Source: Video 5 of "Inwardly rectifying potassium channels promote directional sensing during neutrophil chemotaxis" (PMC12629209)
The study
The authors use live 3-day-old zebrafish larvae to examine potassium channels, membrane potential and neutrophil migration, altering the inwardly rectifying potassium channel Kir7.1 (gene kcnj13) with drugs, mutants and neutrophil-specific transgenes.

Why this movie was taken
It tests how changing Kir7.1 affects membrane potential in neutrophils exposed to the chemoattractant LTB4 (30 nM in the bath), imaged in the ventral fin. Two panels, one cell each: left, neutrophils overexpressing wild-type Kir7.1; right, overexpressing Kir7.1 Q153H, a dominant-negative form. There is no control panel without extra Kir7.1. Both express ASAP3, a voltage indicator that dims on depolarization, and mCherry-CAAX, a membrane label used for normalization. The heatmap shows the ASAP3/mCherry ratio (lower means relatively depolarized); no colour key is visible in the frames supplied. Z-stacks projected to 2D, about 15 s apart; printed clock 0 to 210 s. Scale bar 10 µm. The direction of the LTB4 source is not marked.

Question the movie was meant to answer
How is the voltage-sensor ratio distributed across each cell over time as it moves, and how do the two genotypes compare?

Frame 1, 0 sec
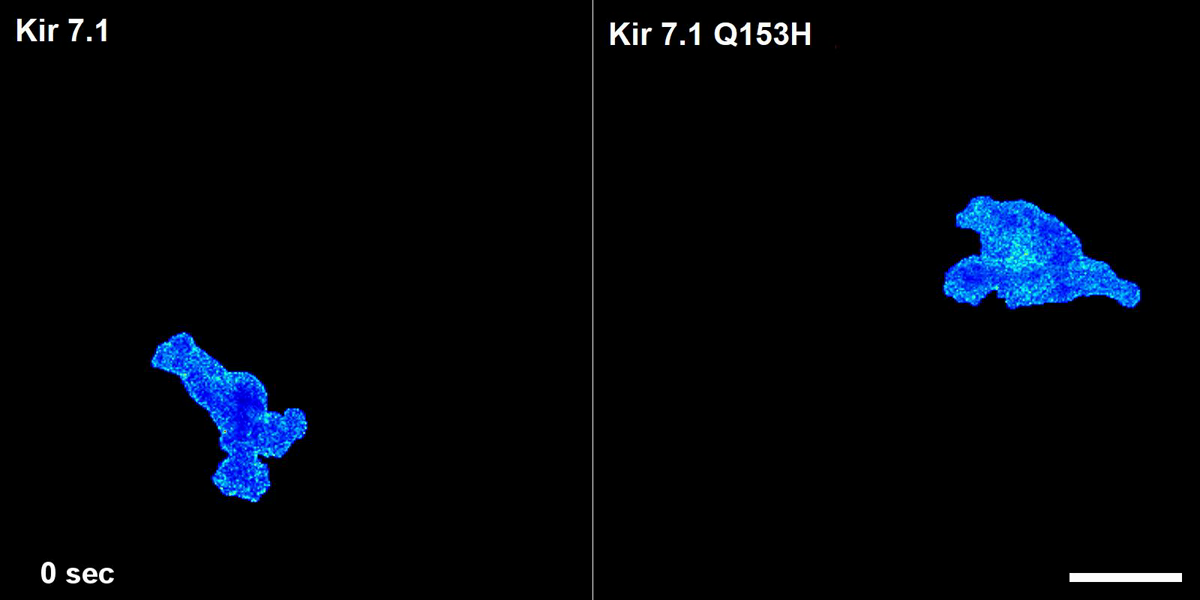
Each panel holds one neutrophil crawling through ventral fin tissue bathed in LTB4. In neutrophils generally, chemoattractant receptors drive Rac and PI3K signalling, so actin extends protrusions at the front while myosin contracts the rear. Potassium leaving through Kir channels normally holds the membrane negative inside. Kir channels are tetramers [PMC1657052], so Q153H subunits should poison channels they join, while extra wild-type subunits should strengthen the potassium conductance and pull voltage toward the potassium equilibrium potential. The movie asks whether this changes where and when the membrane depolarizes during movement.

Both cells are already irregular and protrusive. The wild-type-overexpressing neutrophil is branched, with a long arm and two shorter lobes off a narrow body; its ASAP3/mCherry ratio is lowest in the body and higher along the long arm. The Q153H neutrophil has a broad body, two blunt lobes on one side and a tapered extension opposite, probably front and tail, though one frame cannot prove direction. If the heatmap runs conventionally, its ratio is highest in a mid-body patch and lower in the lower lobe and along the body's flank. Averaged over the cell, the ratio is lower with wild-type Kir7.1 than with Q153H, the opposite of the simple prediction that more potassium conductance hyperpolarizes. Without a key or control cell, and with ASAP3 and mCherry amounts free to differ between cells, I would not call either neutrophil abnormally polarized.

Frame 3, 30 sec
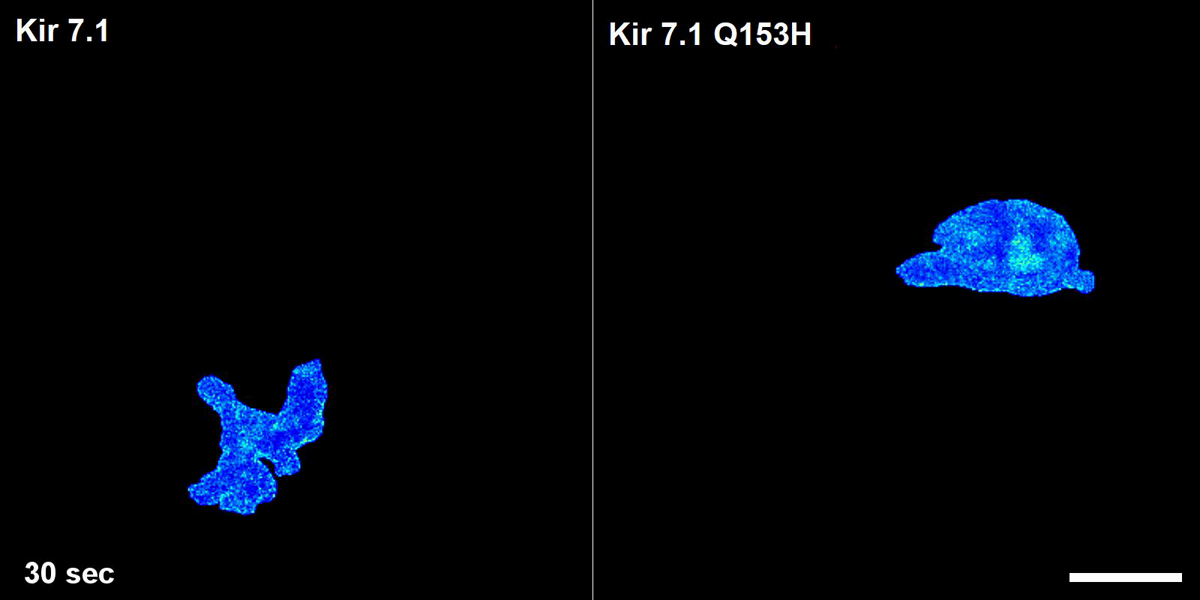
The two neutrophils now differ in how they organise movement. The Q153H cell settles into one front: its lower lobe advances about 4 µm, the upper lobe merges into the body, and the opposite extension shrinks to a knob, supporting its earlier reading as a tail. Forward actin growth and rear myosin contraction probably drive this. The wild-type-overexpressing neutrophil instead withdraws its long arm while a former side lobe elongates into a new one and the lower lobe spreads, so protrusions still compete.

In that cell the lowest ASAP3/mCherry ratio shifts from the body into the growing lobe by 15 s and along the new arm by 30 s, consistent with relative depolarization there. The Q153H cell shows a similar contrast at 30 s: its advancing lobe is among its lowest-ratio regions, about as far below the rest of the cell as the wild-type cell's new arm is below its own. The high-ratio patch persists and hardly moves in the tissue while the cell shifts forward, so it now lies nearer the rear. Voltage normally equalises quickly across such small cells, so uneven probe trafficking or internal membrane could contribute to these differences. So far, both genotypes can pair a growing front with a low ratio.

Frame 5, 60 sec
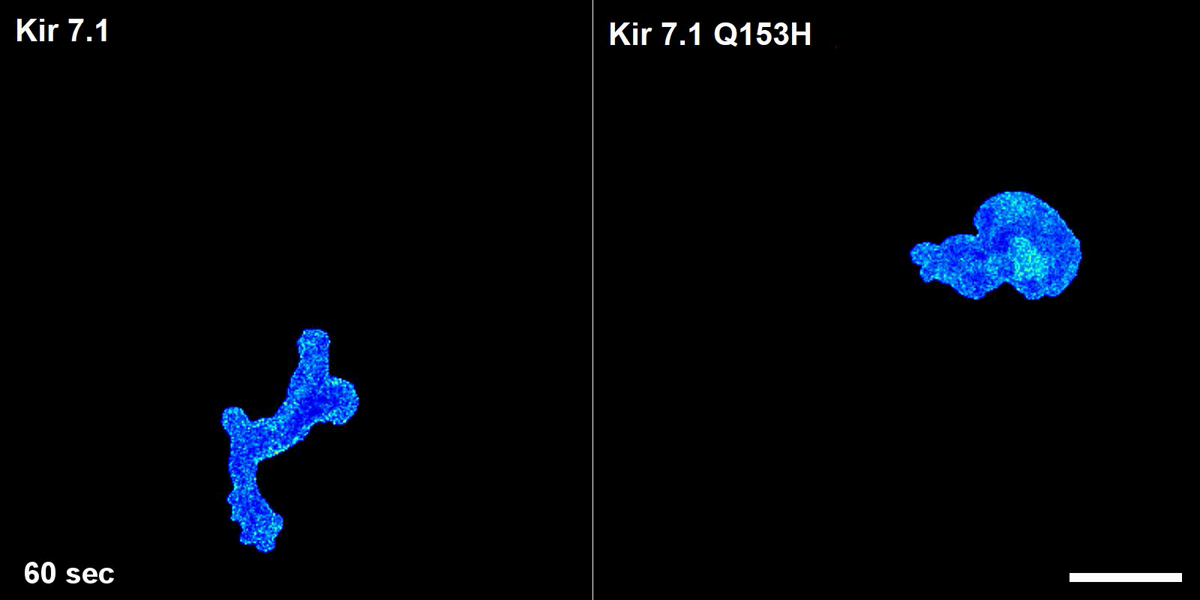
The wild-type-overexpressing neutrophil is being stretched between two opposing protrusive ends, so no single front has won. Its new arm advances about 2.5 µm and forks by budding a rounded side lobe, while the lower lobe extends about 3 µm the other way and the old arm keeps shortening. The thinning body suggests that separate actin-rich fronts are pulling against each other. The lowest ASAP3/mCherry ratio persists along the arm and at its fork rather than at the extreme tips, consistent with relative depolarization in that protrusive region, although the lower end grows without an equally strong low zone.

The Q153H neutrophil did not sustain the single front I described: its leading lobe pulls back by about 2 µm by 45 s, then partly re-extends with a broader base and small new tip buds. The tail knob is absorbed by 60 s and the body rounds up, probably through myosin contraction. The high-ratio patch stays within 1 µm of where it was at the start, even as the cell's mass shifts past it the other way. A voltage signal or an organelle carried by the cell would be expected to move with it, so the patch more likely marks a place in the tissue where the cell is thinned or folded, for instance over an obstacle.

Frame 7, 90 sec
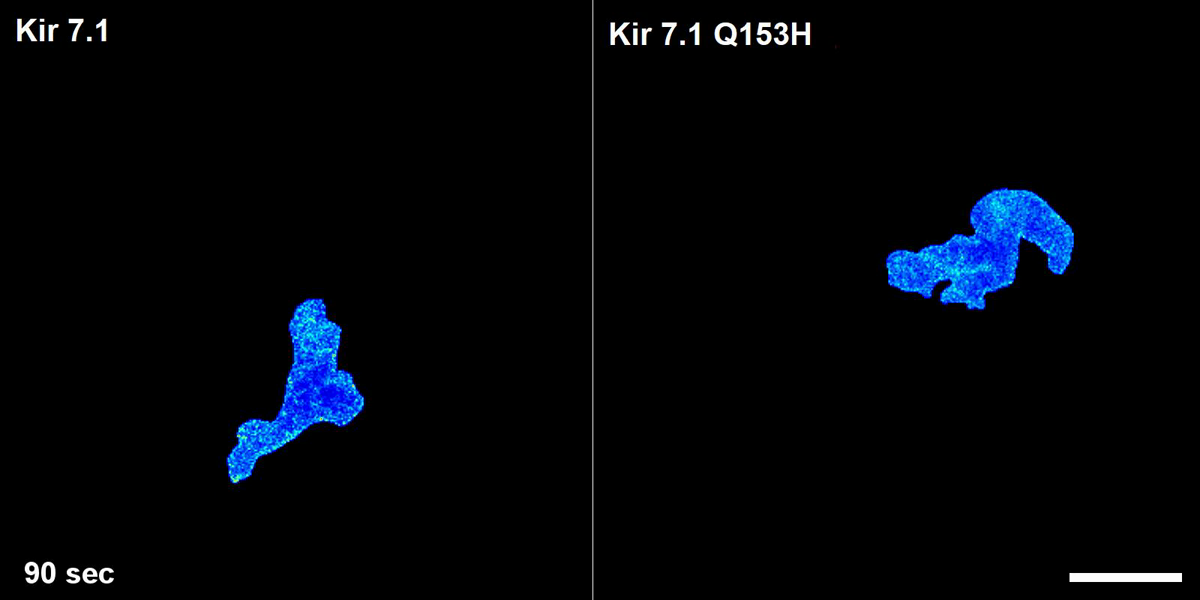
The wild-type-overexpressing neutrophil resolves its tug-of-war. The lower end collapses by about 4.5 µm within 15 s, then more slowly, becoming a narrow tail that absorbs the old-arm stub. The opposite arm keeps advancing, nearly 3 µm in all, and thickens as cell volume shifts toward it. The losing end probably lost adhesion and was pulled in by myosin, freeing the winning front. The lowest ASAP3/mCherry ratio now fills the fork and side lobe, while the advancing tip and tail are higher. Relative depolarization would thus lie behind the leading edge, unless probe distribution explains it.

The Q153H neutrophil advances its leading lobe about 2 µm and adds lower buds by 90 s. By 75 s a gap opens over most of the place where the high-ratio patch lay, leaving an arched, hooked rear that then shortens slightly. This supports the reading that the patch was a thin sheet of cell spanning a fixed spot in the tissue, probably an obstacle the rear has now drawn clear of; a drop below the ratio mask could also open the gap. Either way the patch was probably not a hyperpolarized region.

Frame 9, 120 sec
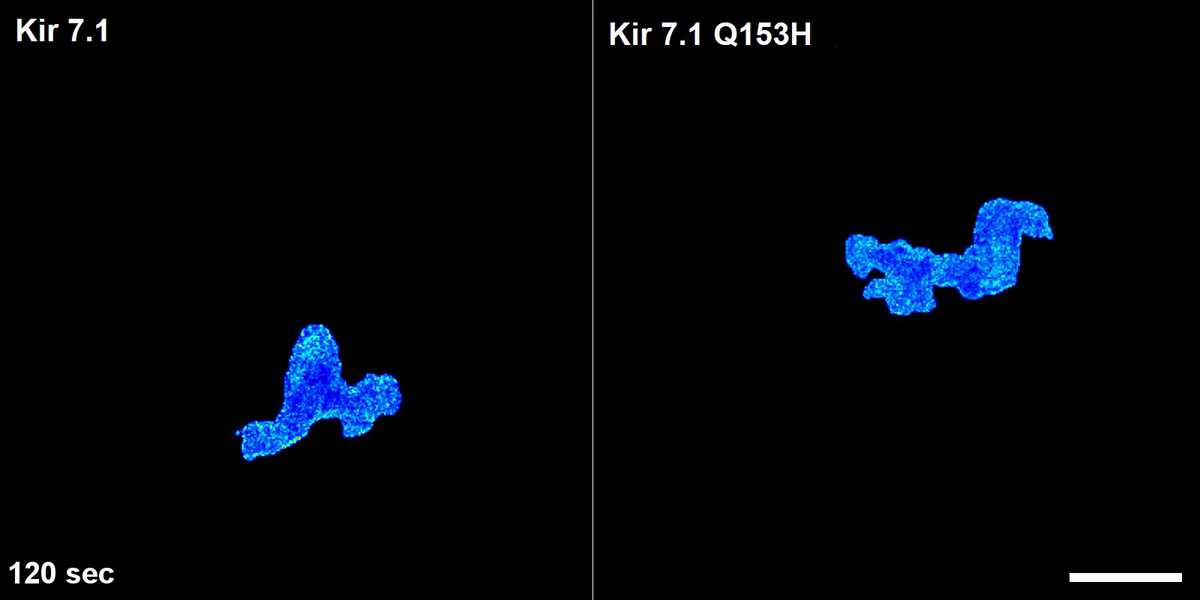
The wild-type-overexpressing neutrophil switches fronts, so my note that its tug-of-war was resolved was premature. Its side lobe extends steadily, about 3.5 µm in all, while the formerly winning arm barely moves until 105 s, then retracts about 2 µm into a blunt cone as the tail shortens. Actin growth probably now favours the lobe, with contraction overtaking the arm. The lowest ASAP3/mCherry ratio preceded this outgrowth in the lobe, but now stays mainly in the body and arm base, with higher values near the tips. This could mean relative depolarization behind protrusions, or simply differences between thick and thin regions.

The Q153H neutrophil keeps one overall direction but splits its front. Its leading edge gains about 3.5 µm, the forward lobes broaden beyond a narrow waist, and its rear hook shortens by about 3 µm, consistent with rear contraction shifting volume forward. Its low-ratio patches are scattered between the front and waist, without a stable front-to-back pattern.

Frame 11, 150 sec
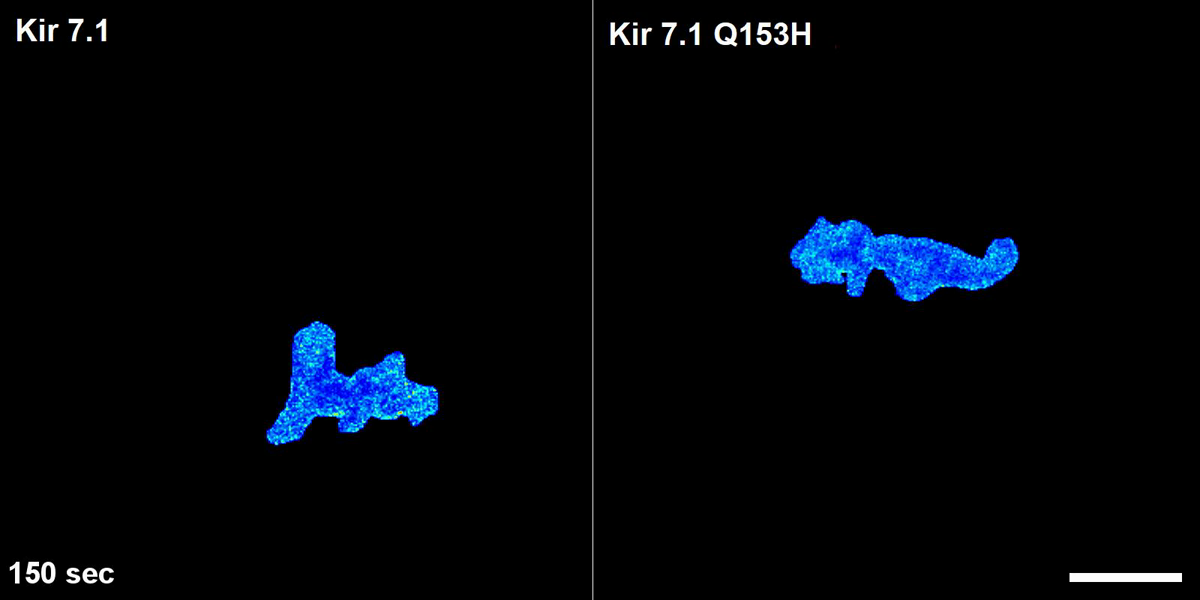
The Q153H neutrophil settles its split front and moves as a whole. Its upper forward lobe wins, advancing about 3 µm by 135 s and 2 µm more by 150 s, then broadens with small buds. The lower lobe stays nearly fixed in the tissue while the body moves past, shrinking to a side bulge. The rear hook pulls in mostly before 135 s and straightens as the old waist fills, probably because rear contraction drives cytoplasm into the winning front.

The wild-type-overexpressing neutrophil still favours its side lobe, which gains about 3.5 µm steadily and then forks as the tail is drawn in by about 2.5 µm. However, its former arm does not keep retracting: its tip narrows, extends slightly, then broadens, so contraction had not simply overtaken it.

In the wild-type-overexpressing cell the lowest ASAP3/mCherry ratio stays in the body and the base of the side lobe, behind higher tips. In the Q153H cell it lies both just behind the front and in the rear bend at 135 s, then is deepest in the rear third at 150 s, while the winning front is the highest-ratio region. Neither advancing edge is therefore the most depolarized part of its cell, if the ratio reads voltage there; thickness and probe distribution remain alternatives.

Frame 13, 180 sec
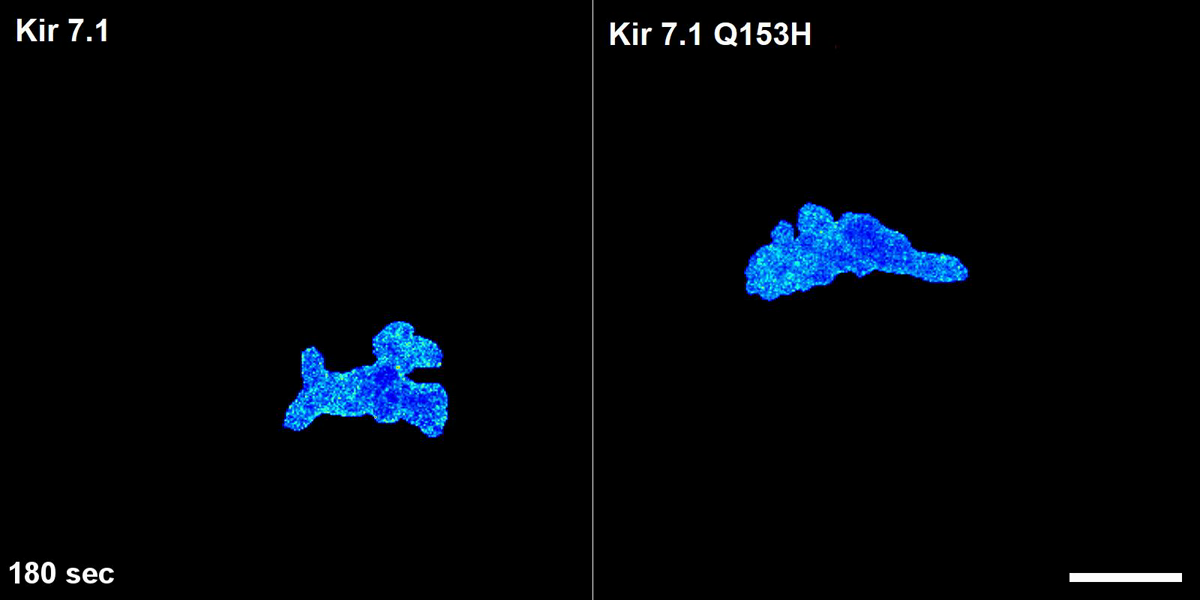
The wild-type-overexpressing neutrophil commits to its forked side while dismantling the other end. The upper branch grows nearly 3 µm, mostly by 165 s, then bends and broadens at its tip; the lower branch spreads and advances about 1 µm. The former arm narrows, then shortens by about 2 µm, so its recovery at 150 s was brief. The tail is drawn in steadily, about 2 µm in all, probably as contraction pushes cytoplasm toward two still-competing actin-rich fronts.

The Q153H neutrophil translocates efficiently: front and rear each move about 4 µm, and the tail straightens. A small side projection stays fixed as the body passes, then is mostly absorbed by 180 s, suggesting a released tissue contact. New upper buds do not stop the main front.

The lowest ASAP3/mCherry ratio moves into the wild-type cell's fork base and lower branch, the slower of its two branches, while the faster upper branch is high. In the Q153H cell it gathers in the mid-body, leaving front and tail higher. In neither cell, then, is the fastest front the lowest-ratio region, which argues against a simple link between local depolarization and growth. The wild-type cell's average ratio has also climbed until it matches the Q153H cell's, so their early difference was not lasting; bleaching of mCherry or gradual hyperpolarization could each raise it.

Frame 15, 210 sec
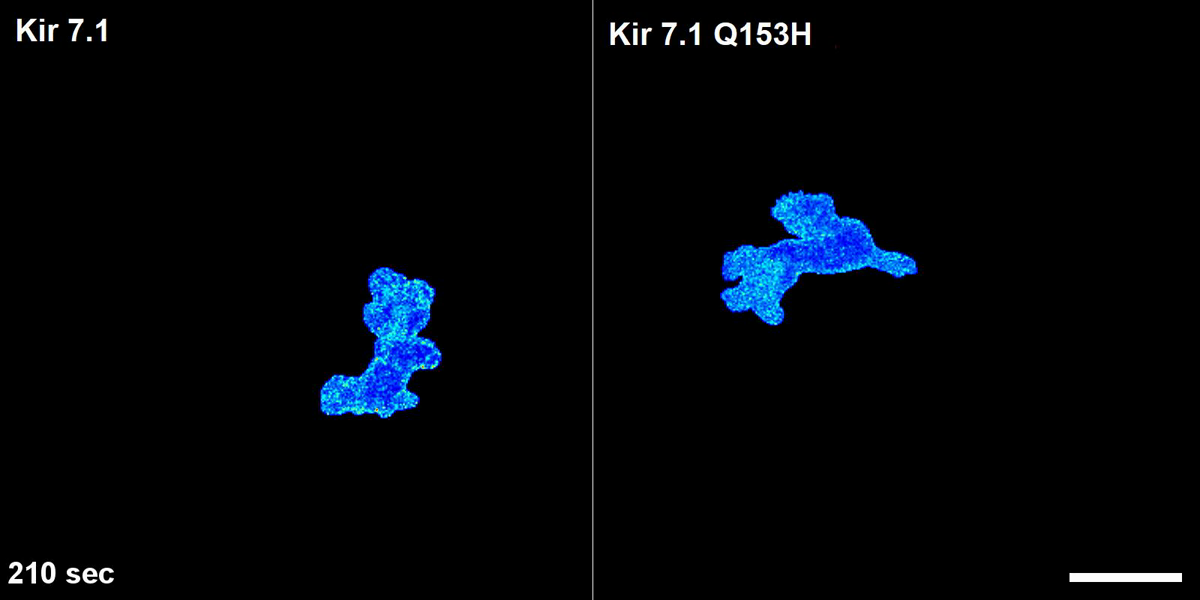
The wild-type-overexpressing neutrophil finally commits to its upper branch and turns. That branch advances almost 5 µm at a steady pace, while its earlier bent tip stays fixed in the tissue as a side lobe. The former arm is absorbed by 195 s, the tail is drawn in by about 3.5 µm, and the lower branch mostly collapses afterwards. Contraction probably feeds cytoplasm into the surviving actin-rich front.

The Q153H neutrophil splits again, so the upper buds I dismissed at 180 s did matter: one grows into a second front. The main front bends downward by 195 s, then forks, while the tail shortens by about 4.5 µm, fastest early.

The lowest ASAP3/mCherry ratio marked the wild-type cell's lower branch just before it collapsed, and now lies mainly in the body and fixed lobe. The Q153H low zone remains in the body, with the main front the highest-ratio part of the cell, as at 180 s. Low ratio therefore does not reliably predict a winning front in either cell, and a low body between higher ends is now common to both. One cell each, without a control, leaves the genotype comparison unresolved.

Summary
Neutrophils move by extending actin-rich fronts and contracting the rear with myosin. Potassium conductance helps set the membrane voltage that ASAP3 reports. Both neutrophils crawl throughout and repeatedly choose between competing protrusions.

The wild-type-overexpressing cell replaces its first arm by 30 s and is stretched between opposite ends at 60 s. It withdraws the lower end by 90 s, then shifts growth to a side lobe by 120 s, which forks by 150 s. By 210 s it has turned along one branch. Its centre is displaced about 15 µm.

The Q153H cell pulls back its leading lobe at 45 s, rounds up by 60 s, then advances in one overall direction, fastest at about 105–180 s. It splits its front at 120 s, consolidates at 150 s and splits again by 210 s, with about 20 µm displacement. Probably, local actin growth starts these fronts and contraction removes the losers; neither actin nor myosin is labelled. The clock runs on to 240 s, when the wild-type-overexpressing cell has one broad front and a narrow tail, and the Q153H main front has become a long, thin process.

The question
The movie answers this partly for distribution, and not for genotype. The ASAP3/mCherry ratio is uneven and changes with shape. In the wild-type-overexpressing cell, the low zone moves from the body (0 s) into the growing arm and fork (30–90 s), then the body and arm base (120 s), the fork base and lower branch (180 s), and the body and fixed lobe (210 s). In the Q153H cell, the leading lobe is low at 0–30 s beside a high mid-body patch; scattered low zones follow (120–150 s), then a low mid-body with a high front and tail (180–210 s). Lower ratios suggest relative depolarization, but neither cell keeps one front-to-back pattern throughout. Cell-wide, the wild-type-overexpressing cell starts lower than Q153H, against the simple expectation that extra Kir7.1 hyperpolarizes, but climbs to match it by 180 s. In the study's LTB4 movie of a cell without extra Kir7.1, the ratio also drifts up, so the climb may be partly mCherry bleaching. One cell each, with no matched control or key, cannot establish a genotype difference.

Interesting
1. The wild-type-overexpressing cell's low-ratio zone enters a lobe before it grows (90 s), but also marks the lower branch before it collapses (180–195 s), while the faster upper branch is high at 165–180 s. Local depolarization might mark fronts under competition rather than winners. Confidence is low. Test by correlating ratio with later edge velocity in many cells, using a voltage-insensitive ASAP3 control.

2. Late in the movie, low ratios lie in the body and higher ones toward the ends, in both cells. The study's movies of cells without extra Kir7.1 also show a low mid-body, where mCherry is often brightest, so internal or crowded mCherry could produce it without a voltage difference. I am fairly sure of the pattern, unsure of the cause. Test with unprojected slices, clamped voltage and a volume marker.

3. Some features stay fixed in the tissue while the cell passes: the Q153H high-ratio patch (0–60 s), which becomes a gap at 75 s, its lower lobe (135–150 s), and the wild-type-overexpressing cell's bent tip (by 210 s). They may be adhesions or matrix obstacles that steer front choice. Immobility is clear; adhesion or obstacle is a guess. Test with labelled matrix, talin imaging and integrin inhibition.

